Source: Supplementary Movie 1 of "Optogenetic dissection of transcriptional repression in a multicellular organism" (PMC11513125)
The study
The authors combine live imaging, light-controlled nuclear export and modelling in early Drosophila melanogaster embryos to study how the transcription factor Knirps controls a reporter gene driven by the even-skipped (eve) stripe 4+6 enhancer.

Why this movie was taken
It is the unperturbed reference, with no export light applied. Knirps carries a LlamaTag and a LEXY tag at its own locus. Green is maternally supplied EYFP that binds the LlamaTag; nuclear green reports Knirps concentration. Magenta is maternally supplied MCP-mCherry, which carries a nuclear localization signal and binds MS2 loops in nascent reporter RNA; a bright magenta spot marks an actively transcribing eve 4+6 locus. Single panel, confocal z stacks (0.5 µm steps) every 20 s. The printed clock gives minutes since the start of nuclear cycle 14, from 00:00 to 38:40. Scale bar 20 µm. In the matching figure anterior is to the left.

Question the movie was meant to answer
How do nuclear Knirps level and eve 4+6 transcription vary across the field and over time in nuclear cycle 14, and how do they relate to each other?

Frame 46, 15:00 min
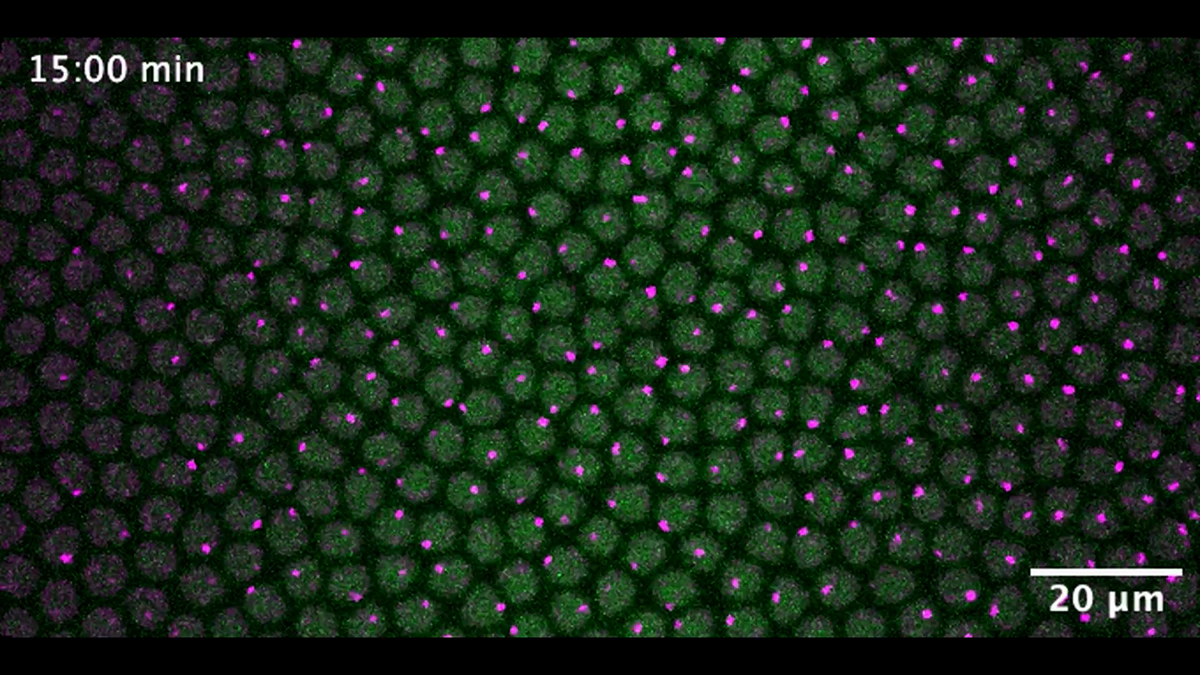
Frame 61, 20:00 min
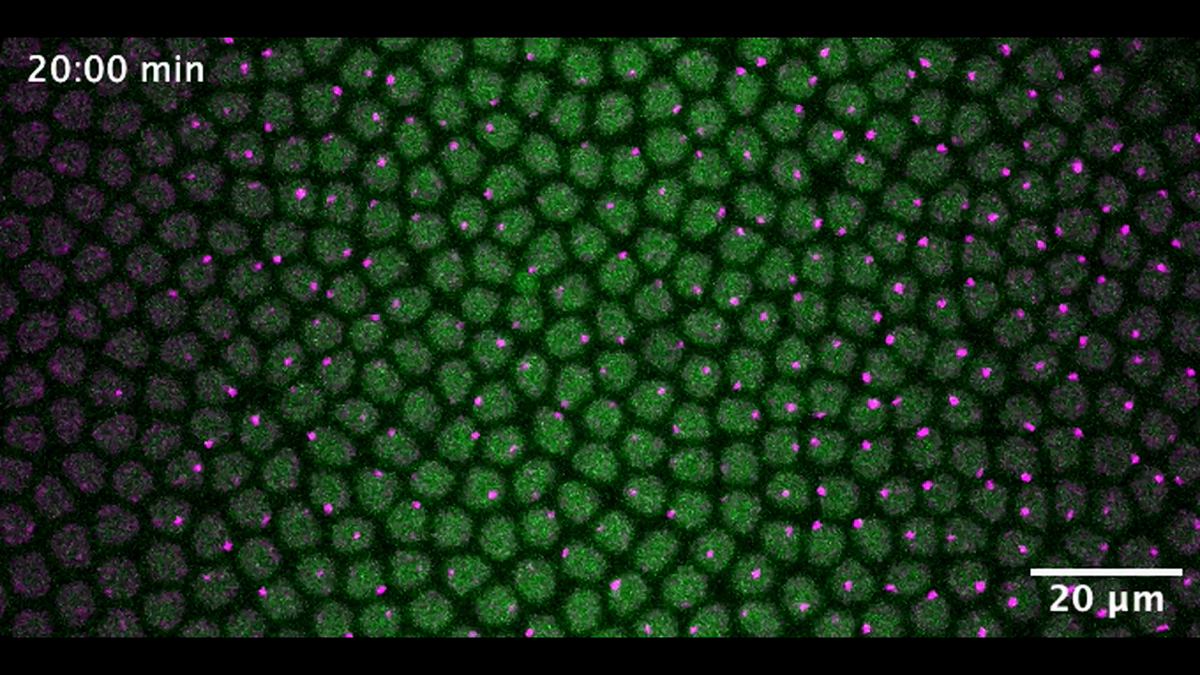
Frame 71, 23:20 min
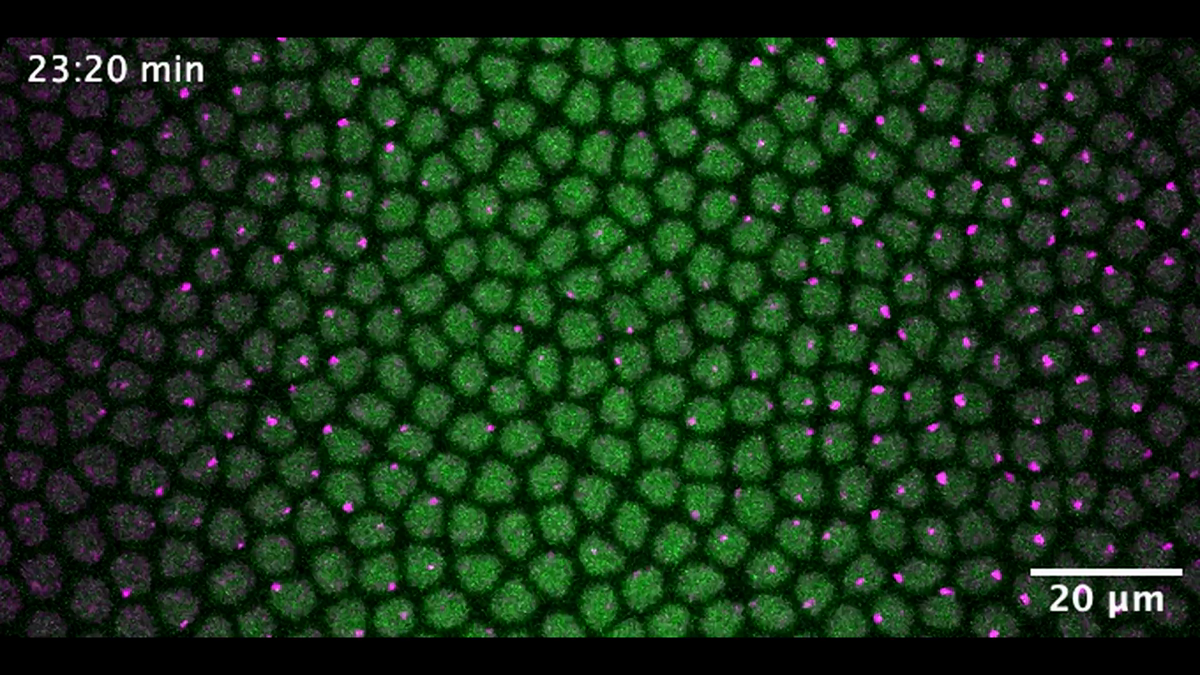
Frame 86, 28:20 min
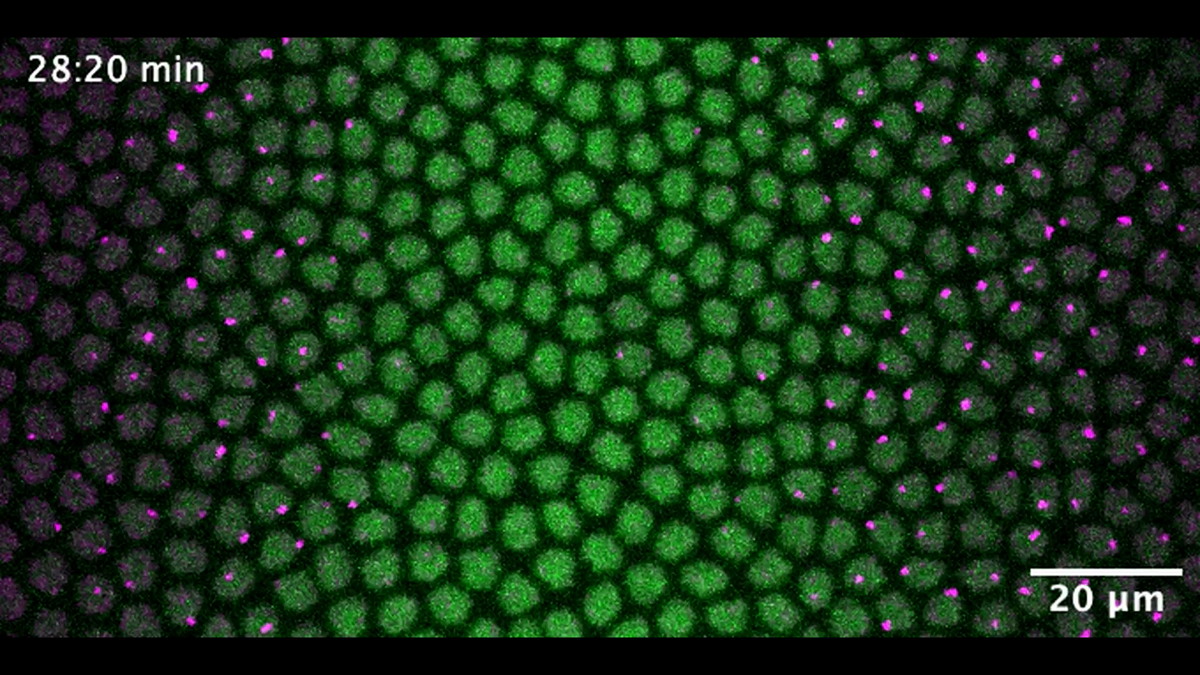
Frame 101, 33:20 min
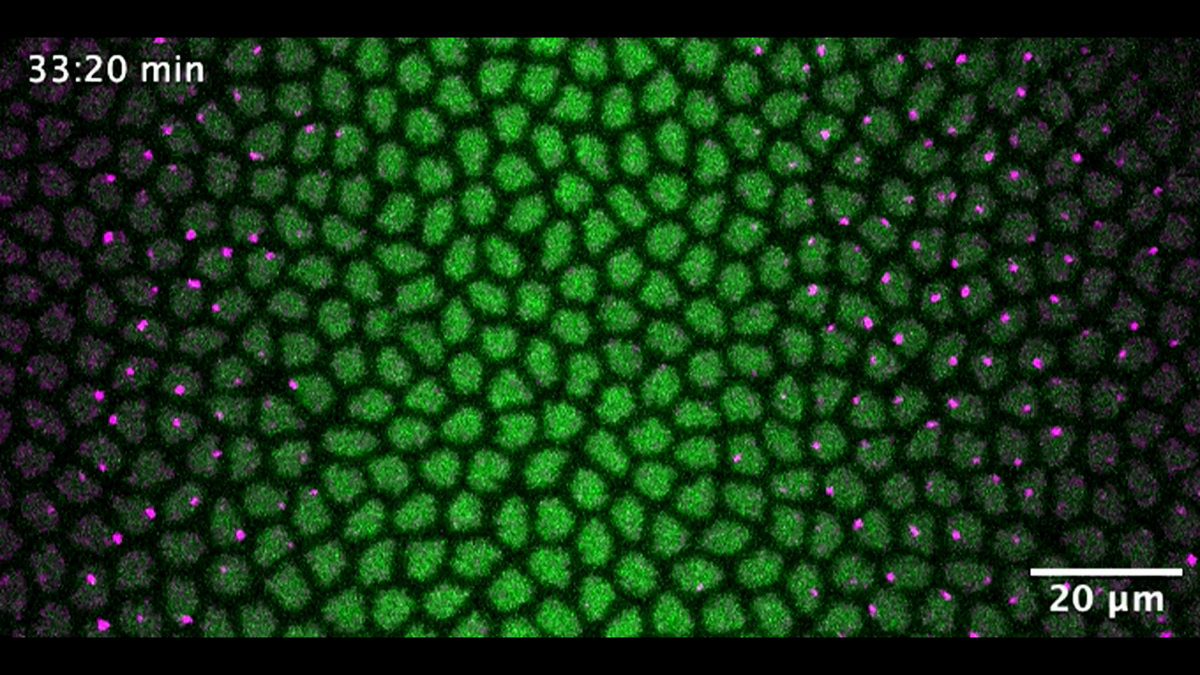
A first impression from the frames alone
Similar nuclear Knirps silences anterior-flank nuclei more often than posterior-flank nuclei. At 23:20 the notes found about 32% of anterior-flank but 72% of posterior-flank nuclei active in a matched intermediate EYFP range, with a similar difference at 33:20. The frames agree: bright spots sit in moderately green nuclei posteriorly, but mostly in dim nuclei anteriorly. Inference: the Knirps input-output curve depends on position, through added Hunchback anteriorly, stronger activation posteriorly, or because rising and plateaued Knirps are read differently (the anterior slope is still climbing while the posterior one has levelled off).

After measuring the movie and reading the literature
Same Knirps level, stronger silencing toward the head
In the fly embryo filmed here, nuclei on the head side of the Knirps band switched off the eve 4+6 reporter at a somewhat lower Knirps level than nuclei on the tail side, and the authors already plot this shift in their supplement.

The cause was not tested: Hunchback and the activators were not imaged, and one embryo carries most of the evidence. What is seen is a difference between the two slopes of the Knirps band. At EYFP 75-105, a spot is present in 23/39 anterior and 45/57 posterior nuclei at 23:20, and in 12/25 and 27/35 at 33:20. The EYFP level at which half the nuclei are off is 84 anteriorly and 106 posteriorly at 33:20, with separate intervals. The gap is smaller than the reader's 32% against 72%, and it is not significant in this range at 28:20 or 37:20. In dimmer nuclei at 33:20 there is no difference (13/15 vs 19/24 at EYFP 45-60).

A depth or detection bias is unlikely, since nuclear mCherry is similar or slightly lower posteriorly. Subtracting cytoplasmic green shrinks but does not remove the gap at 23:20 and 33:20. An uneven background cannot be excluded from a display movie. In Movie 4 the direction is the same only in the last minute before light (4/11 vs 14/18 at -1:00, 4/12 vs 13/18 at -0:20), with no difference earlier.

Of the proposed causes, slow reading of rising Knirps fits worst. Knirps climbs faster anteriorly, so delay should leave those nuclei more active, and matching to earlier EYFP keeps the gap at 33:20. Weaker activation or added repression anteriorly both remain. Supplementary Fig. 10 suggests lower anterior activity once Knirps is exported, but Movie 4 does not show it: 47/55 in both flanks at +8:00. That goes against a simple activation difference in this embryo.

The effect is already in the source paper. Supplementary Fig. 5C plots half-maximal Knirps rising toward the posterior, and Supplementary Fig. 3B shows the asymmetric transcription. A reviewer asked about it, and the authors proposed other activators or repressors as the reason and kept their main analysis to the band centre. A second paper states that Hunchback binds this enhancer.

Verdict: a real but modest effect in this movie, already plotted and discussed by the authors. Only the lag test is additional, and it is minor.

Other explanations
1. Knirps history or reading delay, about 8%. EYFP rises faster anteriorly (0.71 vs 0.30 units per frame at 33:20). A delayed readout of a rising repressor should leave anterior nuclei more active, the opposite of what is seen. Matching to EYFP 3 or 5 min earlier keeps the gap: 81 (74-88) vs 103 (98-107) and 78 (70-87) vs 100 (96-105). At 37:20 the lagged intervals overlap. Longer integrated exposure was not tested; the paper finds reactivation time independent of time off (Fig. 3F).

2. Uneven EYFP background or display scaling, about 15%. An offset of roughly 10-20 units would merge the curves. Cytoplasm subtraction leaves a smaller gap (55 vs 67 at 33:20), and no background control embryo is available to me. The paper subtracts one and still plots the shift.

3. Spot detection, depth or focus bias, about 7%. Nuclear mCherry is equal or slightly lower posteriorly, so bias would run the other way; mCherry normalisation keeps the gap at 23:20 and 33:20.

Hunchback alone against activators alone: not separable here.

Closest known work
PMC11513125 (source paper; opened): the nearest known result. Same: half-max Knirps for the on-fraction increases from anterior to posterior, with other activators or repressors proposed in review. Differs: they pool 5-40 min over -4 to +3%; I compare whole flanks at single times and with a lag. What is left as new is only the 3-5 min lag test.
PMC10948998 (passages opened): eve live imaging in Kr heterozygotes; states Hunchback binds the 4+6 enhancer and Knirps sets the posterior borders of stripes 3 and 4. No Knirps threshold by position in the passages read.
PMC3736529 (not opened): models of eve 2 and 3+7.

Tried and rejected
Spot threshold 25 called nearly all nuclei on; replaced by 50, 65 and 90. Movie 4 logistic fits before -2 min were too loose. The broad EYFP 60-120 pool (44/101 vs 79/112 at 23:20) was not used as the headline because anterior nuclei crowd the top of that range: 42 vs 31 in 105-120. My earlier use of Supplementary Fig. 10 as support is weakened, because Movie 4 after export shows no flank difference. Lag matching failed to collapse the curves.

